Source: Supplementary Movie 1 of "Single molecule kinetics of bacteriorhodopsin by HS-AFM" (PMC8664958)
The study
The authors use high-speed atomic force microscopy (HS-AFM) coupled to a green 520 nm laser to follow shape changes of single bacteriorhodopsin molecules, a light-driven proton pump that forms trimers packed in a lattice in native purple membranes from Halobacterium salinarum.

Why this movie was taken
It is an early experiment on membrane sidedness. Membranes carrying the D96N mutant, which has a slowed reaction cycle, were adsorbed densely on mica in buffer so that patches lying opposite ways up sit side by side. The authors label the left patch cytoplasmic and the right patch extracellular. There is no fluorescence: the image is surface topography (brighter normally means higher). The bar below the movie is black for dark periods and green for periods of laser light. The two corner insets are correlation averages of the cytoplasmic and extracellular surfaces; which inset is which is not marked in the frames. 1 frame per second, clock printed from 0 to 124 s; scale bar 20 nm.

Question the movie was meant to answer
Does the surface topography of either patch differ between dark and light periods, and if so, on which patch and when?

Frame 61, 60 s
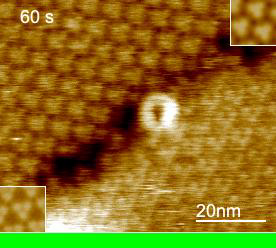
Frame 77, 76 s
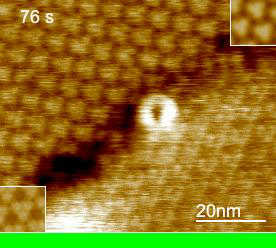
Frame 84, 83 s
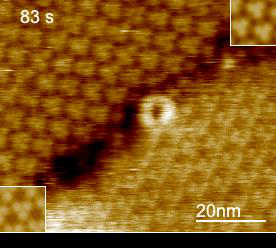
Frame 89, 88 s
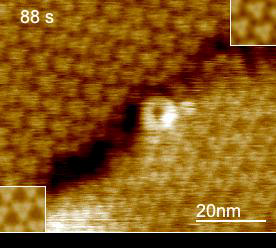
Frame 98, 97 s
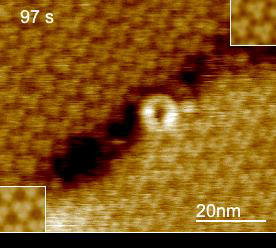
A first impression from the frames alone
The gap seems to fill slowly during light and reopen in later darkness. The notes treat border exchange as independent of light. Compared across the whole movie, the trench beyond the ring is clear at 35-38 s, shallower from about 53 s, and hard to see at 67-77 s, when the deepest hollow is also small. It stays shallow at 81-85 s, then lengthens and deepens from 88-97 s. If the image were simply re-levelled against a risen cytoplasmic patch, the gap should look deeper, not filled, so levelling does not easily explain this. Possible causes are in-plane spreading of the opened crystal, easier edge binding of trimers in their open form, laser-driven drift or warming, or chance in a noisy border with a single light cycle.

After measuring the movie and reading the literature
Two protein crystals draw together under light
In the one light period filmed at one border, the gap between two neighbouring bacteriorhodopsin crystals narrowed as one shifted about 1.2 nm relative to the other without either lattice visibly stretching, and most of the shift was undone over roughly ten seconds after the light went off.

This rests on one border and one light cycle; none of the other four movies contains a border, and no control wavelength or raw heights exist. What is seen is firm; its cause is untested.

Two bacteriorhodopsin crystals of opposite orientation lie side by side on mica. The first reader thought the gap between them fills in light and reopens later. It does. The dark area of the trench falls from about 1,500 to 750-1,000 pixels, stays low about five seconds after light-off, and recovers by frames 96-100; three threshold definitions agree. Filling starts at frames 40-41, earlier than the reader thought, though the deepest hollow does fill slowly.

More informative is what the crystals do. Relative to the left lattice, the right lattice moves towards it by about 3 pixels within a few frames and 4-4.8 pixels by the end of light, roughly 1.2 nm. The ring-like particle travels with it. On shared scan lines the shift exceeds 2 pixels in 0 of 39 frames before light, 40 of 40 in light, 8 of 8 just after, and 0 of 30 from frame 96. Brightness re-levelling cannot move a lattice, alignment moves both patches together, and scan distortion would stretch lattices by about 3% at light-on, which neither shows.

Local lattice spreading came out against: the left cell area is back at its dark value while the gap stays narrow, and Movies 2 and 3 show no consistent expansion. Sliding does not explain everything either: a simulated shift accounts for a fifth of the lost trench area and half of the hollow's. Border material, a rising ledge or display scaling must add the rest.

Does the protein drive it? The shift outlasts the light by about three frames, then decays with a time constant of 8.1 +/- 1.4 s, near the ~10.5 s open lifetime the authors give. But my own contrast measure of closing is faster, 4.1 +/- 2.0 s, the shift lags opening at onset, and 1.2-1.6 pixels never return. Noisy lines at frame 40 allow a jolt; heating or altered tip force remain possible. The right patch presses its opening face to mica, so changed adhesion or curvature is plausible, as is minute expansion summed over a large patch. I give even odds that the open state is the driver.

The paper says the extracellular surface is unchanged and Fig. 1d prints frames of this movie, but no patch motion is reported. It is the only paper I opened; ten searches of the open literature found no precedent. Repeated cycles on such borders, with a non-absorbed wavelength, would decide.

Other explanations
1) Re-levelling or colour scale. The displayed right patch drops at onset (about 360 to 314) and stays low (about 320) after light-off while the gap reopens; brightness cannot move lattice phases. It may affect threshold areas. As sole cause of the shift: 2%.
2) Scanner drift, distortion or alignment: contradicted by the row-matched test and near-constant lattices. 3%.
3) Mechanical jolt or setpoint change at light-on: noisy scan lines in frame 40 coincide with onset, so it could give the step; it does not simply give the creep or the slow return. 15%.
4) Photothermal effect, or altered tip force pushing a patch: not excluded. Cantilever heating should end well within a frame (general knowledge), but slower heating of the sample was not tested. 20%.
5) Chance border dynamics: one cycle. No other step in 125 frames matches the onset, but the border also erodes and the ring breaks in late darkness (frames 106-125), so reopening beyond the starting area is not light-specific. 10%.
6) Lattice spreading visible in the field: came out against. Left cell area rises at most 0.4% early, then returns to its dark value while the shift grows; Movies 2 and 3 disagree in sign. Expansion too small to see locally remains open.
7) Trimers binding at the border: probably contributes, especially in the slowly filling hollow, whose left edge advances about 8 px, but cannot shift the right lattice or ring.

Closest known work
PMC8664958, the only paper opened: same movie; reports opening and ~10.5 s closing of D96N on the cytoplasmic side. Left as new: the relative displacement of the two crystals and the gap narrowing. Search results seen as abstract openings only: PMC10188430, light-dependent rotation of purple membranes and trimers in suspension, a different motion without supported crystals; PMC2685002, conformational changes within the lattice by diffraction, not patch displacement; PMC11966745, purple membrane patches on a surface under light, concerned with gel formation. From memory and untested: older work reports light-induced bending of purple membranes, and earlier HS-AFM work reports outward protomer displacement in D96N; bending would be the nearest precedent for a patch-scale response. Ten searches of the open literature returned no report of supported patches approaching under light; subscription papers were out of reach.

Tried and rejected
Lattice expansion inside the field: left cell area 497.2 px2 before light, 499.4 and 498.8 early, 497.1-497.2 late while the gap stayed narrow; Movies 2 and 3 show no consistent expansion.
Translation as sole cause of filling: a synthetic shift gives a fifth (trench) to half (hollow) of the loss.
Ring centroid was noisy because the ring changes; template matching replaced it.
A frame-by-frame test of the lower right patch gave zero shift because its window held the static scale-bar text; text-free windows move (-2,-1) from frame 41.
First lattice run on other movies printed nothing; rerun.
Closing time: 4.1 +/- 2.0 s from lattice contrast, no usable fit for motif phase, 14 +/- 11 s for the trench, so matching kinetics is suggestive only.
Circular shift: best match of displacement with light at a 5-frame delay (r = 0.89), no significance test with one cycle.
The pre-light trench area itself wanders (about 0.6 to 1.4 of its mean), so the gap area alone would be weaker evidence than the lattice shift.

